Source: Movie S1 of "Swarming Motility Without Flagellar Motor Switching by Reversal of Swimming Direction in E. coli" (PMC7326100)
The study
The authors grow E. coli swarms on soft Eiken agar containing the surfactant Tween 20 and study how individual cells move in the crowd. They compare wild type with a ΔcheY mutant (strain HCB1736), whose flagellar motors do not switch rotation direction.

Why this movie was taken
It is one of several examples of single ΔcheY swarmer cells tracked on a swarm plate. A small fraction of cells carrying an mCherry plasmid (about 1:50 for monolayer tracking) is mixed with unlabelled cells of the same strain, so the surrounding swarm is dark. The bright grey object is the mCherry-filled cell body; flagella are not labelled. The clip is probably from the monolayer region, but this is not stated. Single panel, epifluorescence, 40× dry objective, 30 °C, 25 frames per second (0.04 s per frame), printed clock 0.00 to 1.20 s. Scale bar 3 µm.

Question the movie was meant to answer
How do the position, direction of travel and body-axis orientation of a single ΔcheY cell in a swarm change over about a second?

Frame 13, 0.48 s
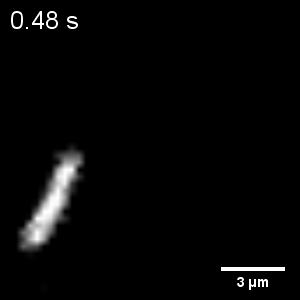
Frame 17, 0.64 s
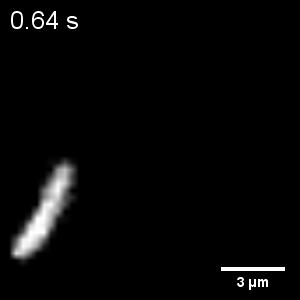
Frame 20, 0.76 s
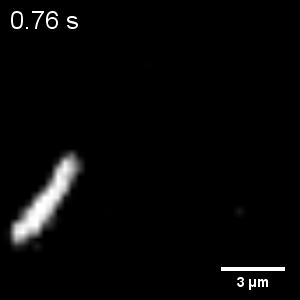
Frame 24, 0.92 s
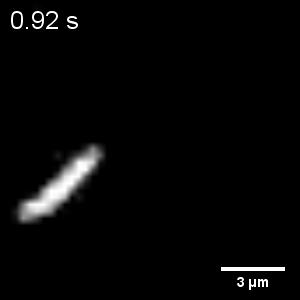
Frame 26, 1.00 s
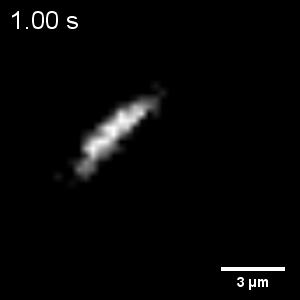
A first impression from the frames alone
Travel reverses end for end without the body turning round, in a cell whose motors should not switch. Seen: the pole that led on entry still faces the original heading while the cell slows (0.44-0.48 s), nearly stalls, creeps backward (0.68-0.96 s) and leaves with the other pole in front (0.96-1.20 s). The poles never exchange places and apparent length stays about 5 µm, so this is not a U-turn in the plane or a flip through the vertical. Established: without CheY the motors should stay counterclockwise, and wild-type swarmers are thought to back up by switching. Inference: the bundle was mechanically loosened and gathered at the other pole, or the crowd carried the cell back against its thrust. The stall of about half a second leaves time for the bundle to move. Neither route needs motor switching.

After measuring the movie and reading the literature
Jammed swarm cell backs out without turning round
A swarming E. coli cell whose motors should not switch direction stops and then leaves the way it came with its other end in front, which is the very result this movie was published to show.

First, what could not be tested: the cause of this reversal. The cell's flagella are unlabelled, its neighbours are dark, and neither tracked paralysed cells nor a tethered-cell assay is in the paper. The movement itself is real, and it is the published point of the movie.

Seen, in one cell. I tracked the body and kept the identity of its ends. It enters with one pole leading, slows from 0.44 s, almost stops by 0.56-0.64 s, creeps backward at 0.5 to 9.5 µm/s until 0.92 s, then leaves at 22 to 66 µm/s with the other pole in front. It never turns more than 32° between frames and stays 4.91 ± 0.19 µm long, so neither a U-turn nor a vertical flip fits. It does turn along its curved lane, and the way out lies within 0.44 µm of the way in. The clip is not reversed footage. Step speeds are uneven, and some exceed the paper's range, so I do not rely on single values.

Repeats. The leading pole changes in 4 of 5 other movies by my reading, and in the fifth (S4) by the authors' annotation. Only 1 of 5, Movie S2, does so without large body rotation (two reversals). S3 and S6 rotate by about 110° and 100°. All were picked to show reversals.

Explanation, inferred. Filaments still turning counterclockwise probably lose their bundle when the cell jams and re-bundle at the old head (about 75%). Movie S5 shows the bundle moving from one end to the other, and the 0.5 s pause fits the paper's reversal time. Against it, the body-fixed version needed here is not cleanly filmed: the authors' own outlines show the S5 body passing through vertical, and S4 rotates strongly. Carriage by neighbours remains possible (about 18%): S6 argues against needing drift, but in a dilute layer, and S4 does not help. Residual switching is about 5%; the authors saw no filament shape change.

Source paper. The legend states the finding, Figure 1A appears to show this event, Figure 6A draws the body-fixed mechanism, and Figure S11 gives reversal angles. The text reports 0.375 reversals per second, against 0.4 in wild type, rising with density. Searches found nothing closer.

Verdict: real, already the headline of the source paper, low interest. The retraced lane is the only detail I did not find discussed, and it rests on one cell.

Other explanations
1) Carried back by the crowd against its own thrust: about 18%. For: neighbours are invisible; it retraces its lane within 0.44 µm; it creeps for about 0.3 s before the fast exit. Against: fast axial exit after a stall; in S6, a dilute swimmer, reversal occurs while two faint neighbours shift only 0.05-0.22 µm, though a swarm differs; filaments do relocate in S5. The deciding test, tracked paralysed cells in the same swarm, is not in the paper; deltamotB was used only for colony spreading. S4 does not separate drift from swimming. 2) Residual clockwise rotation: about 5%. Against: authors report no polymorphic change; tethered assay missing. 3) U-turn in plane or flip through the vertical: under 2%; step rotation at most 32°, length never under 4.4 µm. 4) Splice, reversed playback or object swap: under 1%.

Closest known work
Nearest: PMC7326100 (source, opened): same movie, same observation, same bundle-relocation explanation; nothing substantial is left as new. PMC7522084 (passages read): E. coli ATCC10798 swims forward and backward with curly filaments, but through motor switching. PMC11623706 (passages read): B. subtilis swarmers stall with bundles splayed open; reversals not studied. PMC6153309 (abstract only): swarmer motors more counterclockwise-biased; no such reversal. Turner et al. 2010 (wild-type swarmer reversals) known only through the source; my guessed id was unavailable.

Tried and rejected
Palindromic or repeated frames: rejected. In-plane U-turn and vertical flip: rejected. Whole-field drift: not testable in S1 (no reference objects); faint neighbours nearly fixed in S6; S4 uninformative, because a faint neighbour also moves. My first reading that S5 supports a nearly fixed body axis is withdrawn after closer viewing. The position jump in the last S2 frame is my tracker switching object; S2 after frame 19 is edge-cropped and unused; S6 frames 32-38 cross my scale-bar/neighbour mask and are unused. Motion in S1 is more axial than the paper's mean propulsion angle of about 28° (Figure S7); this is not comparable directly, as theirs is averaged over smoothed tracks.

